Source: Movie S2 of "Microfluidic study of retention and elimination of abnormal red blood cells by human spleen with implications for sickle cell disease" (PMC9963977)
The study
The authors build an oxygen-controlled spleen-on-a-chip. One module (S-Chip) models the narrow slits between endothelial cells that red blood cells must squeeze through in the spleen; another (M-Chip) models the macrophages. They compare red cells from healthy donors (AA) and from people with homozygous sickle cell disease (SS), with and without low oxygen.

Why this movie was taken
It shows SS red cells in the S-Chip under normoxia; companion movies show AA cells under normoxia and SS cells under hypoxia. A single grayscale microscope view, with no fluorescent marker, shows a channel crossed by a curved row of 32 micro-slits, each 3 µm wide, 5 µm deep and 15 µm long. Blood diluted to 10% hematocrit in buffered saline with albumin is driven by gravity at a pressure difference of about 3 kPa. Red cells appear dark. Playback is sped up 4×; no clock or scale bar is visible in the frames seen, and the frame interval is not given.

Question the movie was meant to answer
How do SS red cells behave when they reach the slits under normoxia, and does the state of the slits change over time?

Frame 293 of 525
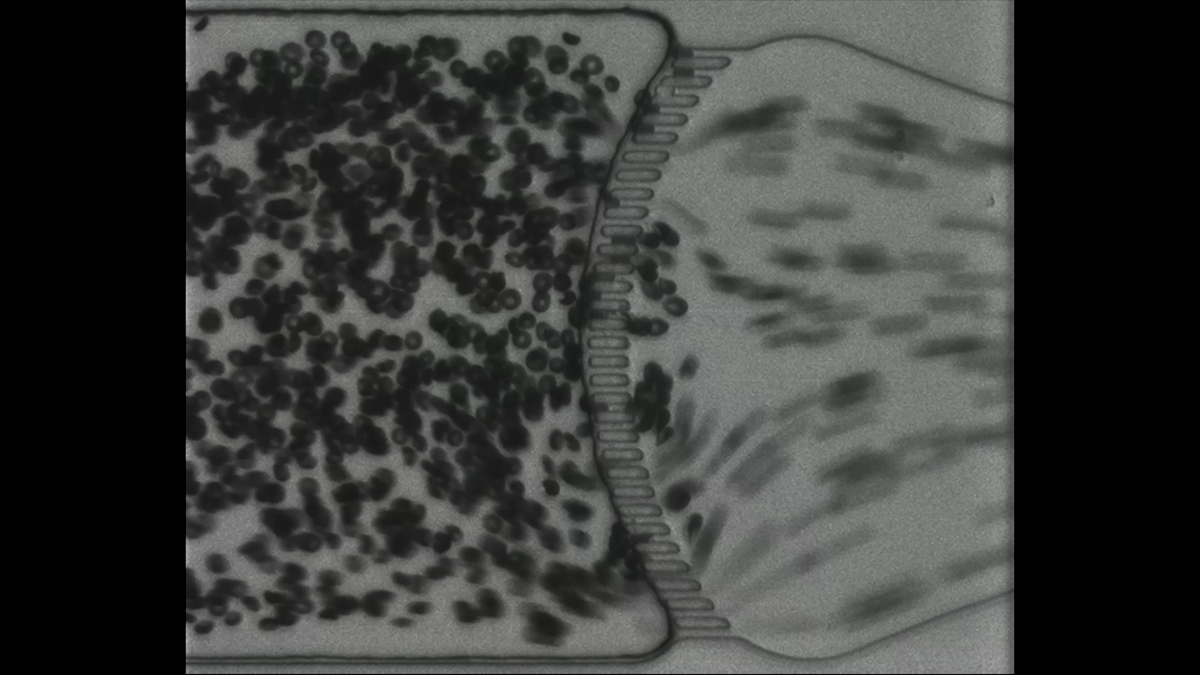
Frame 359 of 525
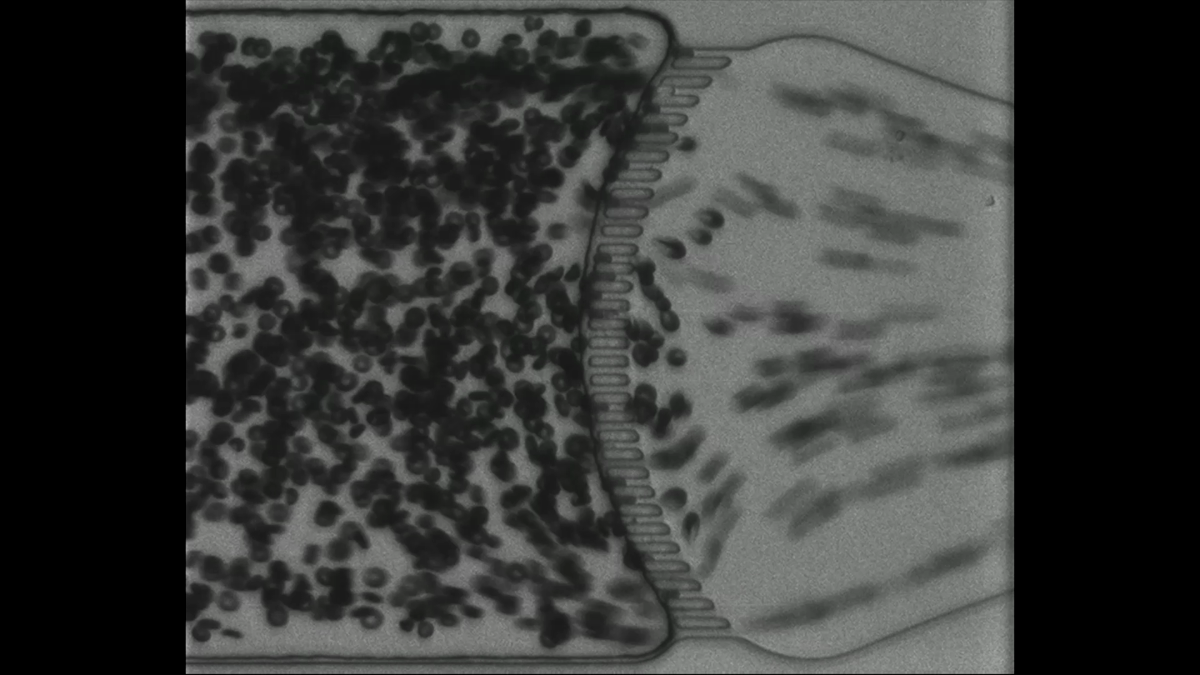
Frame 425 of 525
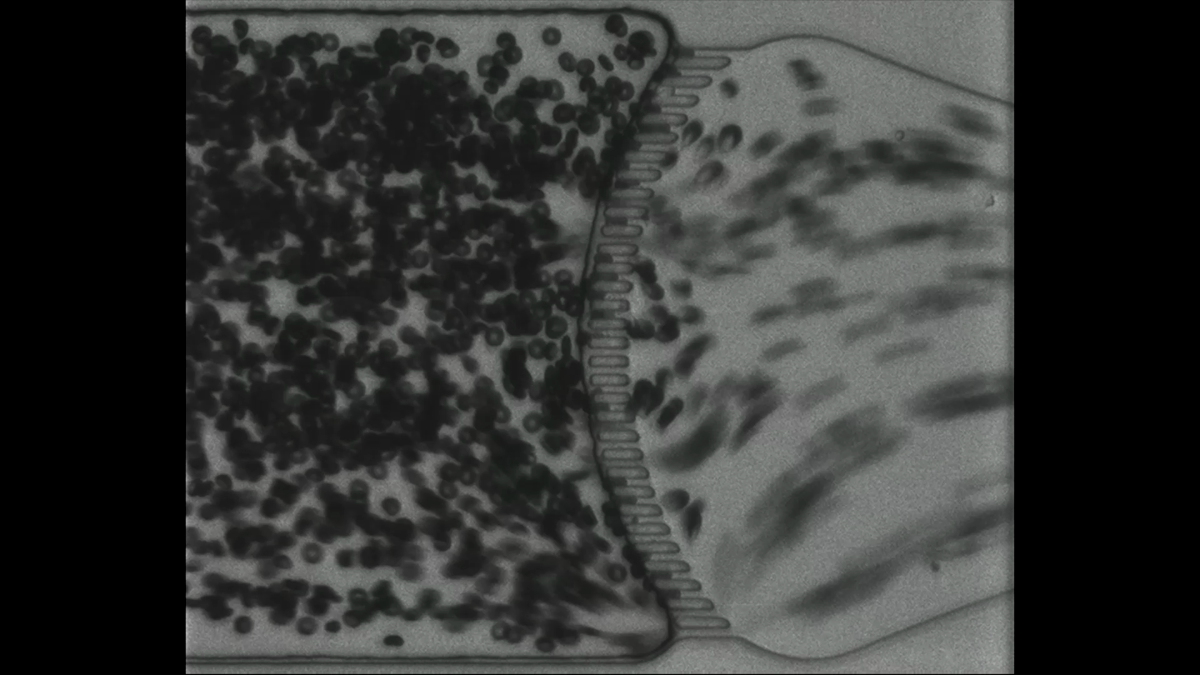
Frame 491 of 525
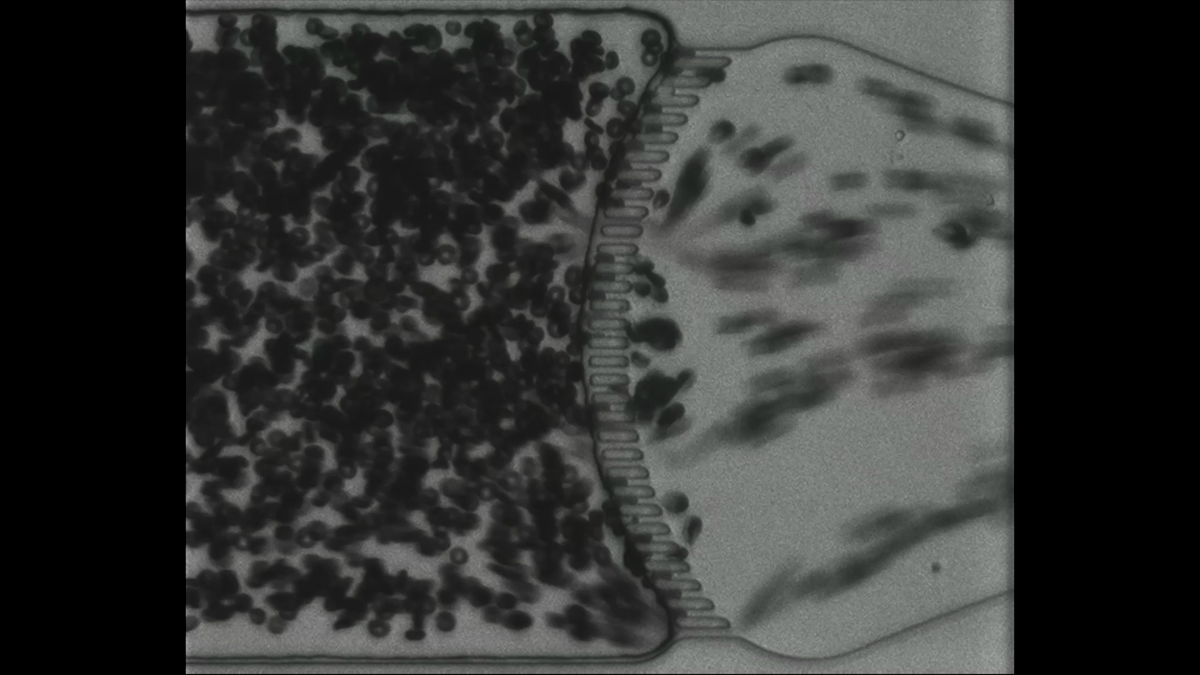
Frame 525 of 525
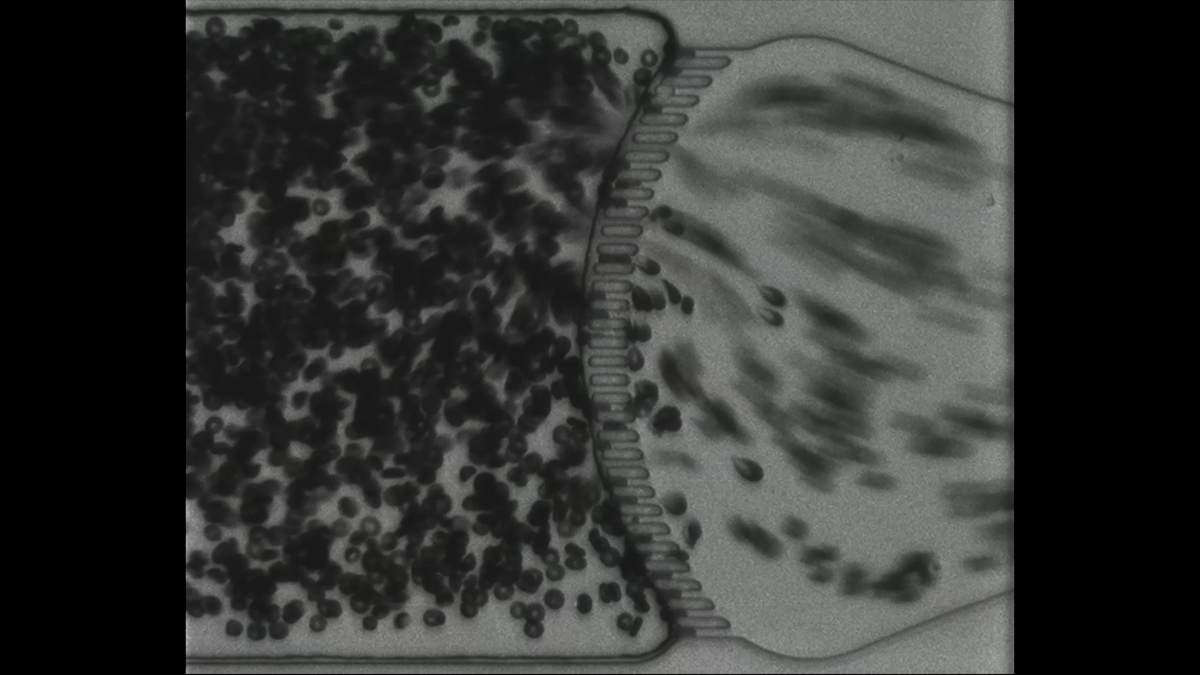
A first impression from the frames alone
The two ends of the filter alternate between running and stalled, roughly in opposition. Seen: at 390-435 the upper end is slow (sharp cells on both sides) while the lower end is fast. At 450 the upper end runs with long streaks and cells at the lower corner look sharper. At 491 the upper end is slow again and the lower is fast. By 495 this has reversed, and it stays reversed through 510 and 525. Inference: lodging and release at one end may change the pressure or flow seen by the other, so separate slits behave as a coupled network. A shared pressure pulse is an alternative, especially for the switch within about four frames at 491-495. Only a few switches are seen, so coincidence is possible.

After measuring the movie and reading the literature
Single slit blockages shift flow between filter ends
In one recording of sickle red cells in an artificial spleen filter, the flow at one end of the slit row almost stopped or restarted four times, with the other end changing the opposite way each time and total flow changing little, as cells plugged or left single slits.

Cause could not be tested: there is no pressure record, and the opposition did not repeat in the two other movies that could be measured. What follows concerns one movie of sickle cells at normal oxygen.

The first reader saw the two ends of the slit row alternate. In 4 of 4 switches the ends do change in opposite directions. The upper corner goes from 14 to 4 px per frame at 381, 3 to 14 at 438, 11 to 3 at 489 and 3 to 11.5 at 493; the lower goes 25.5 to 36, 25 to 19, 21.5 to 26.5 and 26.5 to 4. Only 1 of 4, at 493, is a full exchange. Elsewhere the upper end stalls or recovers and the lower end shifts modestly. Downstream streak shape agrees (r=-0.60; -0.55). Smoothed corner speeds give -0.76 late and -0.51 earlier, but the movie taken as one series is weaker, with 9% of circular shifts as low.

Single slits change at each switch. A stub appears in slit 6 as its jet stops at 489; slit 5 empties as the upper end restarts at 438; at 493 a stub fills the bottom slit and its jet ends, and it is there in every later frame viewed. Matching was partly by eye.

Far-upstream speed changes by at most about 14% at a switch. If the slits hold only about 100 Pa of a roughly 3 kPa drive, total flow is nearly fixed and opposition follows. That is inference.

Healthy cells (S1) show no stalls at either end, as expected when most slits stay open. Sickle cells after reoxygenation (S4) show stalls, but the ends move together (r=+0.28), which counts against opposition as a general rule; total flow is also changing there. S3 was not usable. A shared pulse predicts same-sign change and a flow spike, neither seen here, but a sub-frame pulse remains possible at 493. Synchrony of slit events did not exceed chance, with a detector that missed known events, so a cascade is unproven.

The paper plots only average open fractions (Figs 2K, S1F, S3C) and models slits as closing for good; it describes reopening on reoxygenation. Pore cross-talk is known in colloid filters, at fixed pressure with constant free-pore flow. What remains is a modest point: in this recording slits reopen spontaneously and flow moves with them, so slits should not be counted as permanently closed.

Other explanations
1. Shared pressure pulse as sole cause (about 10%). For: several slits change near 493 (2, 6, 12, 15, 32) and near 438 (5, 13); S4 ends move together. Against: opposite sign in 4 of 4 switches, no total-flow spike, no stage jump, no excess of coincident slit events (max 4 in +/-1 frame, null median 5). That detector missed slit 6 at 493, so this last test is weak. A sub-frame pulse is not excluded.
2. Coincidence of independent slits (about 12%). For: only 4 switches; 0 of 2 other measurable movies show opposition; shift tests are lenient on slow traces. Against: epoch correlations beat all shifts.
3. Imaging or playback artefact (about 3%). Cadence and blur would affect both ends alike.
4. One plug expelling another is an addition to the main reading: see novel_case.

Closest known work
PMC6102238 (passages read), nearest: pore cross-talk in ten parallel nanoslits. Same: blocked pores in a row affect others. Differs: colloids, permanent clogs, fixed pressure, flow in a free pore explicitly constant.
PMC9803713 (passages read): clogging of parallel tapered channels by rigid particles at constant pressure; no end-to-end exchange in the passages read.
PMC7571285 (listing only, not opened): imposed dilation of one channel in artificial red-cell networks.
PMC9963977: the source. Left as new: spontaneous reversible plugging and end-to-end flow shift with sickle cells at constant oxygen, in one movie. Seven searches... the library is limited.

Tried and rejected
Upstream sharpness: poor speed measure (top-bottom r=+0.21 over 150-525), dropped for window matching. Slit-event detector: 272 candidates, no synchrony beyond chance, and known events missed. Window matching in S1 and S4: first run returned nothing; the second gave displacements stuck near 1-2 px in S1 (r=+0.23) and failed for S4, so it was discarded as locking or too-fast flow; streak shape was used instead. S3: brightness jumps make its values unusable. A steady or periodic oscillation is not claimed: the 150-524 series does not beat shifts convincingly.

